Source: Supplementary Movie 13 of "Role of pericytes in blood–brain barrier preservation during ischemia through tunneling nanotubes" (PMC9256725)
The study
The authors co-culture human brain astrocytes with human brain pericytes or endothelial cells and film them live, to ask whether the cells connect through tunneling nanotubes (thin, straight, F-actin-containing bridges lifted off the substrate) and whether mitochondria pass between cells, normally and after stress.

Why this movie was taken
It is one of a set filmed with or without cytochalasin D, covering stressed astrocytes of differing appearance. Astrocytes were kept for 24 h in 2% oxygen without glucose or serum (oxygen-glucose deprivation, OGD), then returned to complete medium with untreated pericytes. Here the co-culture contains cytochalasin D (200 nM), which depolymerises F-actin. Blue: CellMask, a plasma membrane dye loaded into astrocytes. Red: MitoTracker Deep Red, a membrane-potential-dependent mitochondrial dye loaded into pericytes. Grey: apparently a transmitted-light image. Single panel, live widefield microscopy; no clock or scale bar is printed, and the frame interval is not stated.

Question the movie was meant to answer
With cytochalasin D present, are there bridges between pericytes and OGD-exposed astrocytes, and does red mitochondrial signal move between the cells?

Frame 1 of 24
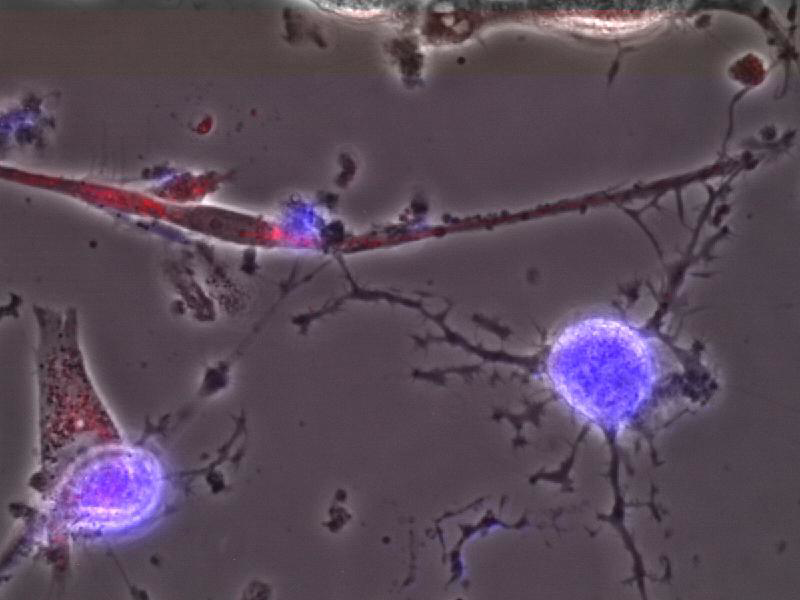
Astrocytes and pericytes are neighbours around brain capillaries, and the co-culture tests whether they can pass mitochondria through tunneling nanotubes. These bridges depend on F-actin, so cytochalasin D should hinder their formation, while microtubule-based processes can persist.

The two OGD-exposed astrocytes that can be identified here have rounded, CellMask-bright bodies; the large rounded cells beyond the spindle pericyte cannot be assigned, because the CellMask channel is missing from that strip in this frame. From the astrocyte standing alone radiate thin, knobbly, branched processes, an arborised shape that in other cells follows actin collapse around surviving microtubules; OGD injury could also contribute to the rounding. Pericytes still hold MitoTracker, so at least some of their mitochondria were polarised enough to load it. Its signal runs along the long spindle-shaped pericyte and is grainier in the broad pericyte beside the other astrocyte.

Contacts already exist despite the drug. A branched process from the isolated astrocyte reaches the spindle pericyte, near a CellMask-positive clump. From the other astrocyte's side, a faint, straight strand with a dark swelling, faintly CellMask-positive, leads toward the same pericyte and forks just before it: one arm meets a short spike from the clump's side, the other runs to the foot of the isolated astrocyte's process. It could be a nanotube, a retraction fibre or a thinned process; one frame cannot show whether it is lifted off the substrate or continuous at both ends. The pink tint within this astrocyte probably reflects overlap with the adjoining pericyte in widefield, so it is not evidence of transfer.

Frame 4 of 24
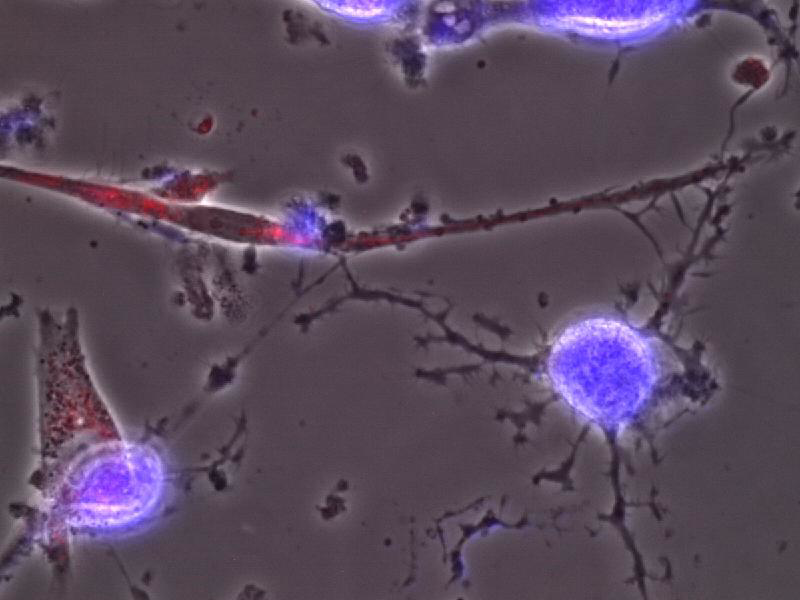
The strand between the astrocyte and the spindle pericyte persists under cytochalasin D, but it is being drawn toward the pericyte. Its large swelling slides that way by about a quarter of its own length and stretches from a stubby to a more elongated shape. The smaller thickening on the astrocyte side moves the same way by a similar amount, so their spacing stays the same, and the fork near the pericyte slides along as well. Parts of the strand shifting together fit tension along it better than one cargo walking on microtubules. None of these swellings shows clear MitoTracker signal, so nothing here identifies them as mitochondria in transit.

The spindle pericyte also starts to withdraw its long process. The beaded tip pulls back along the isolated astrocyte's branch, while the MitoTracker-positive round body, joined to it by a kinked stalk, stays where it is.

The rounded bodies and arborised processes hardly change, suggesting that the drug- or OGD-related collapse was largely complete before filming. MitoTracker remains in the pericytes with no resolvable transfer. CellMask now also marks the large rounded cells beyond the spindle pericyte and the vacuolated body between them, so these are probably astrocytes too.

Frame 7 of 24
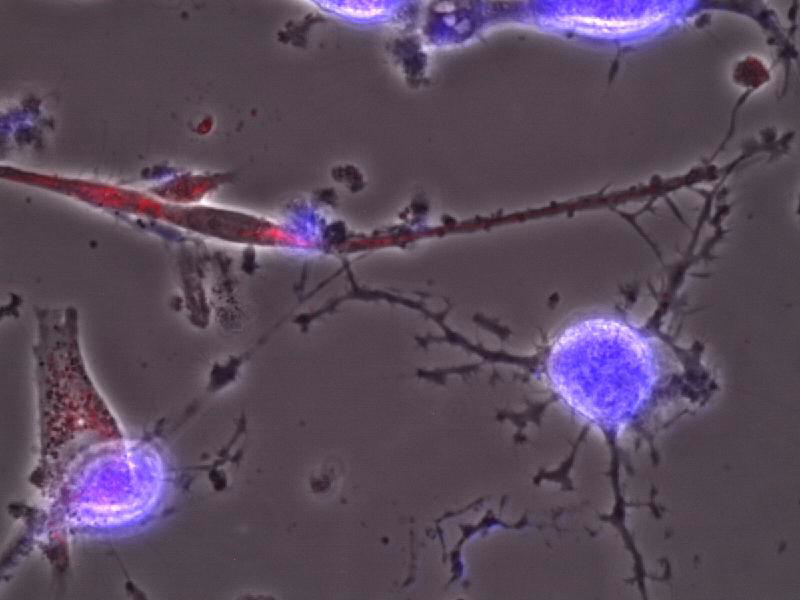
The spindle pericyte is withdrawing its long process, now at its quickest: the beaded tip backs off by roughly a quarter of an astrocyte body's width. The beads near the tip crowd together, as when a shortening process gathers its membrane. MitoTracker goes back with the process, and the round body stays in place on its stalk. Some contractile actomyosin or membrane tension therefore probably survives 200 nM cytochalasin D, though a process losing its adhesions could also recoil passively.

The astrocyte-to-pericyte strand survives and swings sideways at its pericyte end. Its fork slides on, and the arm that ended at the foot of the other astrocyte's branch now passes across that branch and reaches the pericyte farther along. A line that can sweep past another process is at least partly unattached there. This hints at a lifted bridge, but widefield cannot confirm that. Its large swelling creeps only slightly toward the spindle pericyte, with the smaller thickening at about the same spacing, as expected of a taut line and not of fast motor-driven transport.

MitoTracker stays within the pericytes, with no clear signal in the strand. The granular two-lobed body beside the spindle pericyte sways as a whole, as loosely attached debris would, so it says little about edge remodelling.

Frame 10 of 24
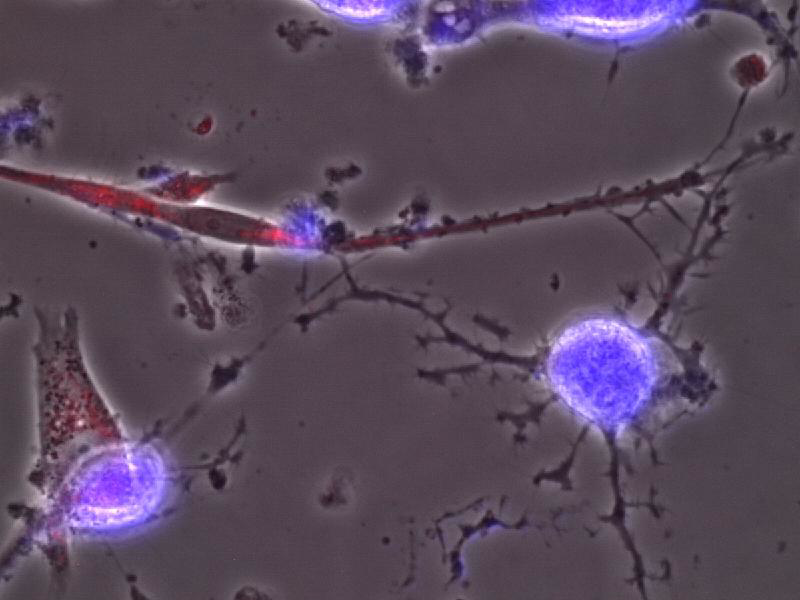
The spindle pericyte's process keeps withdrawing, now more slowly, and the beads at its tip merge into one large round bulb. A fine thread stretches from the bulb toward the isolated astrocyte's branch where the tip used to lie, probably a retraction fibre still stuck at its far end. The stalk to the MitoTracker-positive round body stays attached and straightens as the process recedes, so it is probably being pulled taut as a tether.

The broad pericyte's free edge, notched between two points since the start, thins at one corner and leaves that point narrower. Membrane probably withdraws a little between spots that stay stuck to the substrate, although loss of actin support could give the same shape.

The strand persists, with its large swelling nearly stationary, which argues against ongoing cargo transport. Fine hairs beside the swelling may tether it to the substrate; if so, this portion would fit a retraction fibre or process better than a lifted nanotube.

The stalked body begins to show a pale lobe at its side. It is probably a pericyte fragment or bleb, and nothing shows its signal entering an astrocyte.

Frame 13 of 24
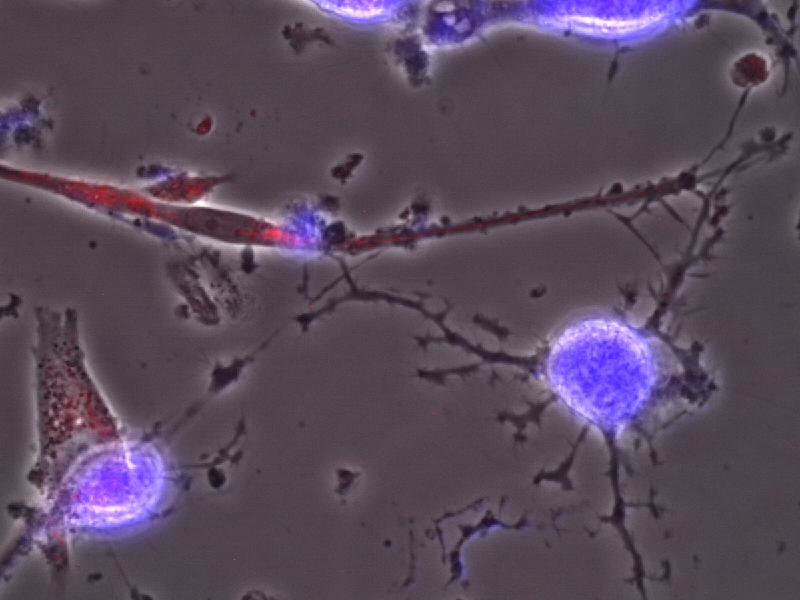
The strand's course now brings it onto the other astrocyte: it no longer runs clear to its fork but meets or passes across the tip of the isolated astrocyte's branch. From this view it could continue beyond to the spindle pericyte, since the arm on the far side lies in line with it, or end on the branch and link two astrocytes. No MitoTracker signal is seen crossing it. Its large swelling creeps slightly, and the fainter thickening on the astrocyte side keeps its distance, so the strand seems to shift as one line without moving a cargo.

The spindle pericyte's process withdraws a little more, ending in a dark, rounded bulb with thin threads ahead of it. Its total shortening since the start is a little over half an astrocyte body's width. The broad pericyte's notch has not deepened and its two points look blunter, so that edge may simply fluctuate between adhesion sites.

The stalked, MitoTracker-positive body bulges out a broad lobe that is pale and holds much less of the dye than the granular core. A smooth bulge largely free of organelles is how a young bleb looks, where pressure lifts membrane off a cortex weakened by the drug or by damage. The dye stays in the body's core, giving no sign of transfer to the nearby astrocyte.

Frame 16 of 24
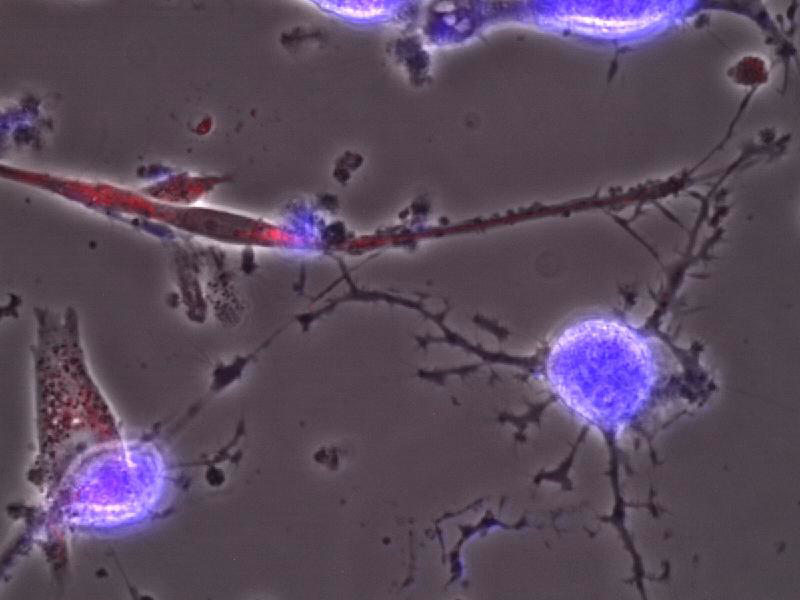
The spindle pericyte's withdrawal has stopped, and its process reorganises at the end. The single large bulb breaks up into a row of smaller beads, suggesting that membrane gathered during retraction is redistributing or blebbing locally. The threads ahead of the tip and the stalk to the MitoTracker-positive body hold, so the anchors they pull on are still attached.

The stalked body's broad pale bulge narrows to a smaller side lobe, as expected if blebs form and shrink on it.

In the broad pericyte, the dark granules jostle but do not become clearly more numerous, larger or more widely spread, while its two-pointed free edge barely moves. They are probably vesicles or vacuoles, and the cell shows no progressive vacuolation here.

The strand makes another small slide toward the spindle pericyte: its swelling and thickening advance together and stay about as far apart. Fine hairs fan out from the swelling's flank, as if it were still held to the substrate while being drawn along. A faint MitoTracker tint near the strand's crossing with the branched process stays where it has been from the start, so it is not evidence of transfer.

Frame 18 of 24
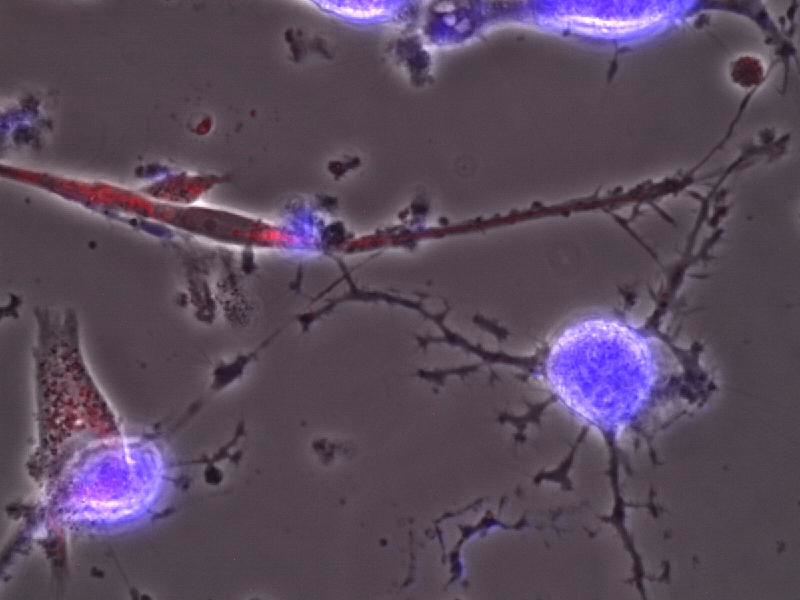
The clearest change is in the stalked, MitoTracker-positive body, which draws its side lobe back in and becomes rounder and more compact. In blebbing cells, retraction follows when an actomyosin cortex re-forms under the bulging membrane and contracts (PMC3989058), so some actin function probably survives 200 nM cytochalasin D. A turn of the body on its stalk could look the same. It keeps its dye, with no signal passing to the neighbouring astrocyte.

In the broad pericyte, the notch in the free edge seems partly filled and its two points fade, as if a thin veil of membrane spread between them or the edge thinned. The dark granules keep jostling with no clear change in number or size, so they give no sign of stress swelling. The spindle pericyte's process holds its shortened length, with its tip still beaded.

The strand's swelling advances only slightly more, its thickening on the astrocyte side holds position, and no MitoTracker signal travels along it. The connection persists without visible mitochondrial transfer.

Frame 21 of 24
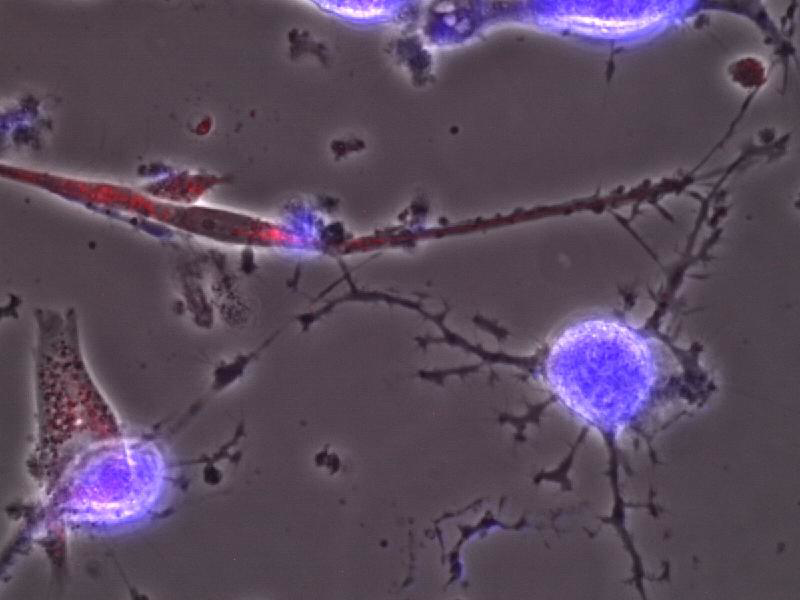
The stalked, MitoTracker-positive body swells out again after its earlier rounding: it is still compact at first, then pushes out a side lobe that persists. Extension, withdrawal and renewed extension fit repeated blebbing, in which internal pressure lifts membrane off a weak cortex and residual actomyosin probably pulls it back. Rotation on the stalk remains possible. The dye moves with the body, and none appears in the nearby astrocyte.

The broad pericyte's two edge points fade further at first and then become distinct again, while the margin on one side of the notch thickens. The gap between the points stays shallower than at the start. This fits an edge that fluctuates between adhesions without net retraction. Its dark granules show no clear trend in number or size, which argues against progressive vacuolation.

The spindle pericyte's process stays short, and the threads ahead of it stay attached, so the earlier withdrawal has neither resumed nor reversed. The strand between the astrocyte and the spindle pericyte, its swelling and its thickening all hold position with no MitoTracker signal travelling through. The existing connection tolerates the drug, but its stability alone does not make it a nanotube.

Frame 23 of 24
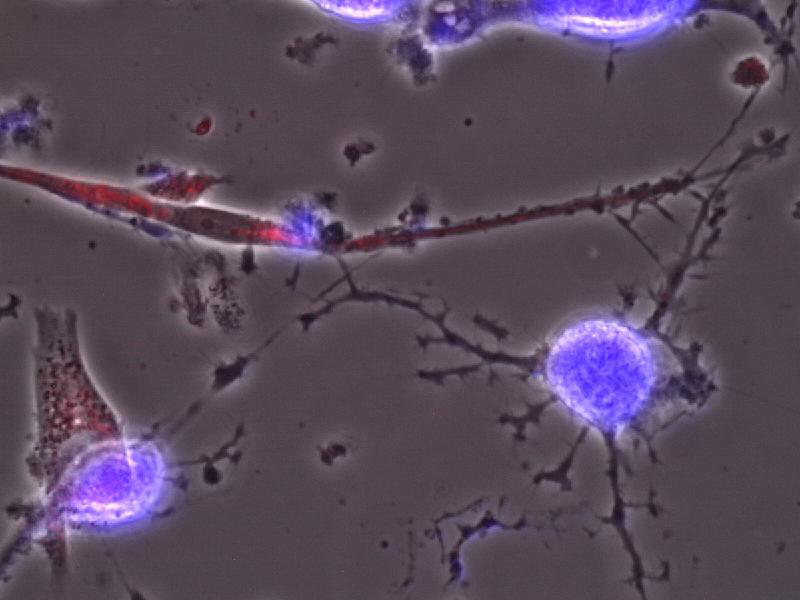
The connection still holds near the end of the film, with no mitochondrial traffic visible along it. The strand between the astrocyte and the spindle pericyte keeps its swelling and thickening in place, and MitoTracker stays in the pericytes and the stalked body. Since the strand was present from the start, its survival shows only that an existing link can persist in 200 nM cytochalasin D. It does not show whether new nanotubes can form. Microtubules or membrane adhesion may hold it up, or F-actin the drug has spared. Transfer of mitochondria too dim or depolarised to show the dye cannot be excluded.

The spindle pericyte does not extend its process again: the beaded tip stays where it stopped, still tied by thin threads to the astrocyte's branch and by the taut stalk to the MitoTracker-positive body. The pericyte therefore shows no regrowth by the end of the film. The stalked body stays lobed with a slightly altered outline, compatible with continued blebbing or rotation. The astrocytes' rounded bodies and arborised processes do not visibly change, so neither re-spreading nor further collapse is evident.

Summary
Pericytes and OGD-exposed astrocytes stayed in contact under cytochalasin D while the contacts were pulled and rearranged, with no visible mitochondrial exchange. No clock is printed, so times are frame numbers; the last file frame is blank, so evidence ends at 23. Astrocyte bodies were already rounded at frame 1, and the arborised processes of the isolated one barely changed, so that collapse probably preceded filming.

The main event was withdrawal of the spindle pericyte's long process. It shortened by a little over half an astrocyte body's width between frames 1 and 13, fastest from 4 to 7, then held. Beads at its tip merged into a bulb and broke up again by 16. The stalk to the MitoTracker-positive body lengthened and straightened, so it is probably a tether.

The strand from the other astrocyte also moved. Its swelling slid toward the pericyte, fastest in frames 1 to 4 and again slightly around 14 to 17, and lengthened by about half; the smaller thickening moved with it. The strand's pericyte end swept sideways over the isolated astrocyte's branch by frame 13. The broad pericyte's edge fluctuated without net retraction. Some residual actomyosin function or membrane tension is likely, with microtubules and adhesions perhaps supporting the processes.

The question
The movie answers this partly. Frames 1 to 23 show a strand running from an astrocyte toward the spindle pericyte despite cytochalasin D. Its identity is uncertain: widefield cannot show that it is lifted or continuous, and F-actin is unlabelled. It crosses the shaft of the isolated astrocyte's branch from about frame 5 and meets or crosses its tip from about 12, so it may link two astrocytes. Its sideways sweep suggests that part of it is free of the substrate, while hairs beside the swelling suggest that part is attached. No new bridge was seen forming. Most studies reducing nanotubes with cytochalasins or latrunculin used micromolar doses (PMC6450976), so 200 nM may leave existing links intact.

MitoTracker stayed in pericytes and the stalked body, with no signal seen moving along the strand or building up in astrocytes. The tint in the adjoining astrocyte is steady and probably overlap. Dim or depolarised mitochondria, or single ones lost in the compressed colour, could be missed, and this movie alone, without its drug-free control, cannot attribute the absence to cytochalasin D.

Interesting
The pericyte's withdrawal leaves a thin stalk and threads. Nanotubes can form when touching cells move apart (PMC13237313), so retraction could create nanotube-like tethers without active outgrowth. I am confident of the withdrawal, less of the mechanism. Test with a membrane-labelled pericyte, substrate-contact imaging, and blebbistatin or nocodazole.

The stalked body carries MitoTracker and changes lobes: a pale, dye-poor bulge at frames 10 to 14, rounder at 18, lobed again by 21. The pale bulge favours blebbing over rotation. It may be a pericyte fragment that could later deliver mitochondria by uptake instead of through a bridge. Confidence is fairly good for blebbing, low for uptake. Test with a genetically encoded mitochondrial marker, annexin V, and longer 3D imaging.

A phase-bright line lies over the astrocyte in continuation of the broad pericyte's edge, faint at frame 1 and sharper by about 10. It could be a membrane fold or pericyte edge lying over or under its neighbour, which would complicate overlap measurements. Confidence is low; confocal sections with separate membrane labels would decide.

